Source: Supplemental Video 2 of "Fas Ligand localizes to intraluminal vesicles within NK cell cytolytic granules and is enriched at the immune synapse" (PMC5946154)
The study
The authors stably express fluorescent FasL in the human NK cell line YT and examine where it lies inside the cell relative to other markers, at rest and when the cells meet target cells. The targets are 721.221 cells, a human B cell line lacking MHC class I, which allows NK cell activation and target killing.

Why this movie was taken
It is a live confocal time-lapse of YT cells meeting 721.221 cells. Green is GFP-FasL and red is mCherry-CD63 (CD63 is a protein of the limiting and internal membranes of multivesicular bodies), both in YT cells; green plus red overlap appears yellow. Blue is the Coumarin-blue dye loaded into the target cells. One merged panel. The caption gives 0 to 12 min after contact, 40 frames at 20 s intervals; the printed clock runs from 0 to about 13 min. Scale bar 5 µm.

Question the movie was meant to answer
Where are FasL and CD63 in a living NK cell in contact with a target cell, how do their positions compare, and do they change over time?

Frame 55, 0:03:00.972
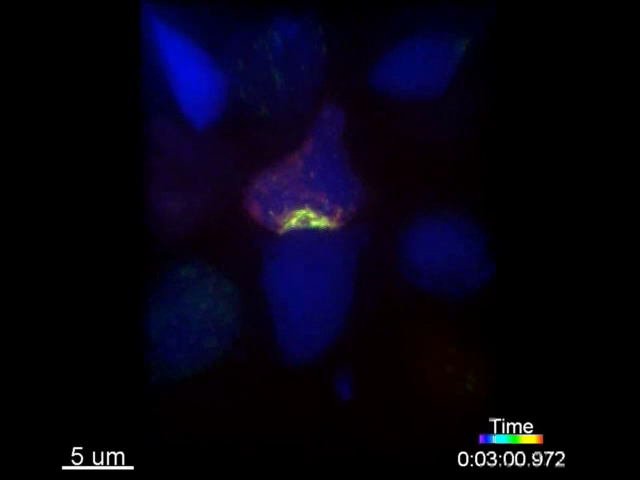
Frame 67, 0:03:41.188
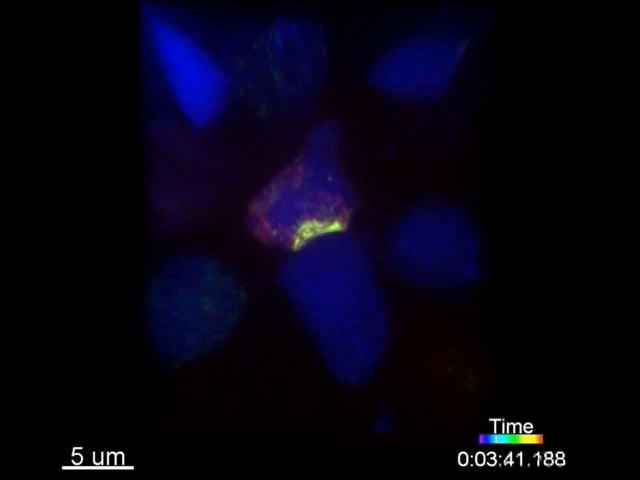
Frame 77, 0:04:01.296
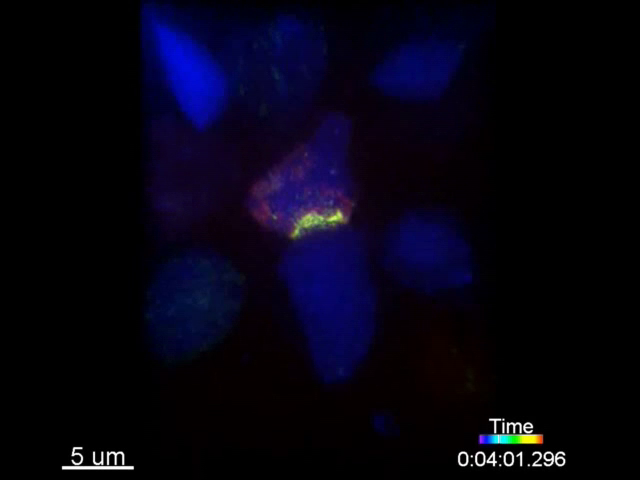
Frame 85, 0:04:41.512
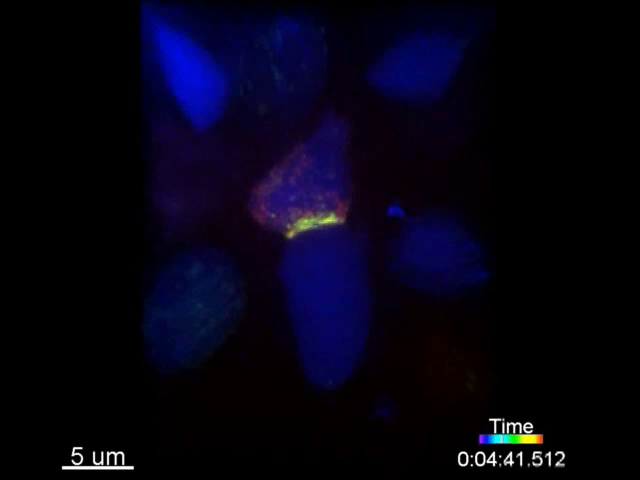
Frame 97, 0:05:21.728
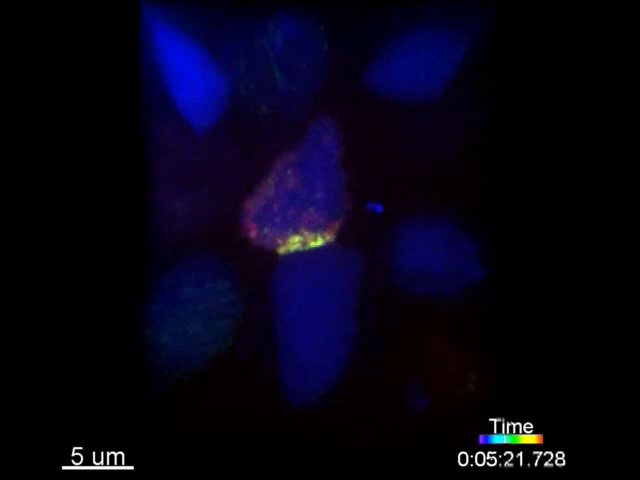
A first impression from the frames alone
The synaptic FasL pool declines after an early peak while the cell stays conjugated. Seen: the pool is most intense and saturated through about 3:00, and it is thinner and less saturated from 7:22 on. The notes put its share of visible FasL at about 70% at 3:00 and about 50% at 13:04, and CD63 falls too. The contact does not break and the target keeps its dye, so this is not simple detachment. Inference: slow fusion, return of organelles to the cytoplasm, or movement out of plane. The GFP-FasL bleaching control (cytoplasm and a stationary neighbour) is reasonable. CD63 has a weaker control: the dim bystander with mCherry signal at the lower right of the field nearly disappears late, so bleaching or focus may add to the CD63 loss. Persistent docking with a shrinking pool would suit gradual rather than all-at-once release.

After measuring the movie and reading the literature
Killer-cell FasL cluster dims during contact; cause unclear
In the one killer cell that can be followed, the displayed cluster of the death protein FasL at the contact dims by about 40% while the two cells stay joined, but the cell also shifts in the imaged volume, so this movie cannot say whether FasL is released, moves back or is simply seen less.

First, what failed. The claim that FasL and CD63 move from the contact back into the cell needs a control for how much cell is in view. I ran one: blue in the same NK cell rises at its rear by x1.90 and x1.76, as much as FasL (x1.87, x2.02) and more than CD63 (x1.35, x1.56), and blue texture spots rise too. The rear gain therefore cannot be taken as movement of organelles. The other needed tests, summed z-stacks, a fusion reporter and an unconjugated double-labelled cell, are not available.

What is seen, in 1 of 1 conjugate: the cluster of FasL and CD63 at the contact dims while the cells stay joined. Over 40 real time points the FasL pool holds a plateau from about 1:20 to 4:00, falls mainly between 4 and 8 min, and ends near 60% of plateau after local background is removed; CD63 ends near 74%. Thresholds move this to 50-65% and 58-82%. The reader's 70% to 50% share is reproduced, 0.72 to 0.49, with a geometric band that includes some cell base. The early peak is not established, because green is most clipped at the first time point.

What is untested is the cause. GFP bleaching is unlikely: a still neighbour keeps its mean signal, although its stronger spots fall from 10.6 to 8.8. CD63 bleaching is possible, since red bystanders lose about a quarter. Tilt, focus or shape change is my leading explanation (about 45%): pool sums jump 20-30% between neighbouring points, and the pool's time trend largely disappears once rear blue is regressed out. That regression is weak evidence, because both change steadily with time; detrended they hardly correlate (-0.22), and blue beside the pool barely changes. So real loosening (30%) and gradual release (18%) stay open. The reader's gradual-release reading has no direct support here.

The source paper says FasL leaves the synapse in its other movie as actin disassembles. There I measured a 67% fall at the synapse and 30% at the distal pole, but that synapse is coming apart, so persisting contact is not repeated (0 of 1). For this movie the paper reports colocalization only, and Fig. S3 stops at 7 min. Fig. 4 is fixed cells without time. The nearest result elsewhere is in CTLs: CD63 granules mostly stay polarized over 14 min, with 15% cycling back. What remains new is one unexplained decline, of low interest.

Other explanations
1. Real loosening of the docked cluster, with organelles or membrane moving back: about 30%. For: pool falls in both channels while the non-pool sum does not (green x1.12, red x1.02). Against: the rear gain, my first evidence for it, is matched by blue; shells 6-40 px from the pool do not gain (green x0.96, x1.05; red x0.91, x0.93); pool loss and nearby green do not correlate (-0.12); no rearward tracks.
2. Gradual exocytosis: about 18%. For: whole-cell green falls about 10% (279 to 252), FasL falls more than CD63, and the paper's EM shows FasL on vesicles released by PMA/ionomycin. Against: no reporter, no green seen building up on the target, and green is the clipped channel.
3. Bleaching or display: about 7%. For: red bystanders lose about 25%, close to the pool's CD63 loss; a field-wide step at frames 72-78 coincides with part of the fall. Against: green neighbour flat; own cytoplasmic red rises (22.2 to 24.1), though the blue control weakens that rise as an argument. Clipping hides a decline and would not create one.

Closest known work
Nearest: PMC4448150 (opened). In mouse CTLs with CD63-mCherry in 4D, 85% of granules stay polarized over 14 min, 15% cycle back into the cell body, and the cluster relaxes slightly within 2 min of centrosome docking. Same: a CD63 cluster that relaxes during contact. Differs: CTL, no FasL, no pool sum. Left as new: only a displayed FasL and CD63 decline in one YT conjugate, of unknown cause.
PMC5946154 (source, opened): departure of synaptic FasL in Video 1, tied to actin disassembly.
PMC5241346 (opened): review of granule membrane retrieval after fusion; no FasL pool.
PMC11844255 (opened): GCC2 and Golgi keep granules converged in YTS cells; no FasL.
PMC3172191 (opened by keyword): no FasL or CD63 passage found.
PMC8733945, PMC2943471: seen in search, not opened.

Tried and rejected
My first reading, that the rear gain of FasL and CD63 shows material moving back, did not survive the blue control: blue in the same shells rises as much. The doubling of green spots is likewise matched by blue spots. A distance-time map gave no clear rearward tracks, and 20 s spacing is coarse. Pool and nearby cytoplasmic green did not correlate (-0.12). A gamma of 2.2 moved the band share only from 0.96 to 0.84, so the size of the decline depends on unknown display scaling. Fig. S3 was compared by eye only.

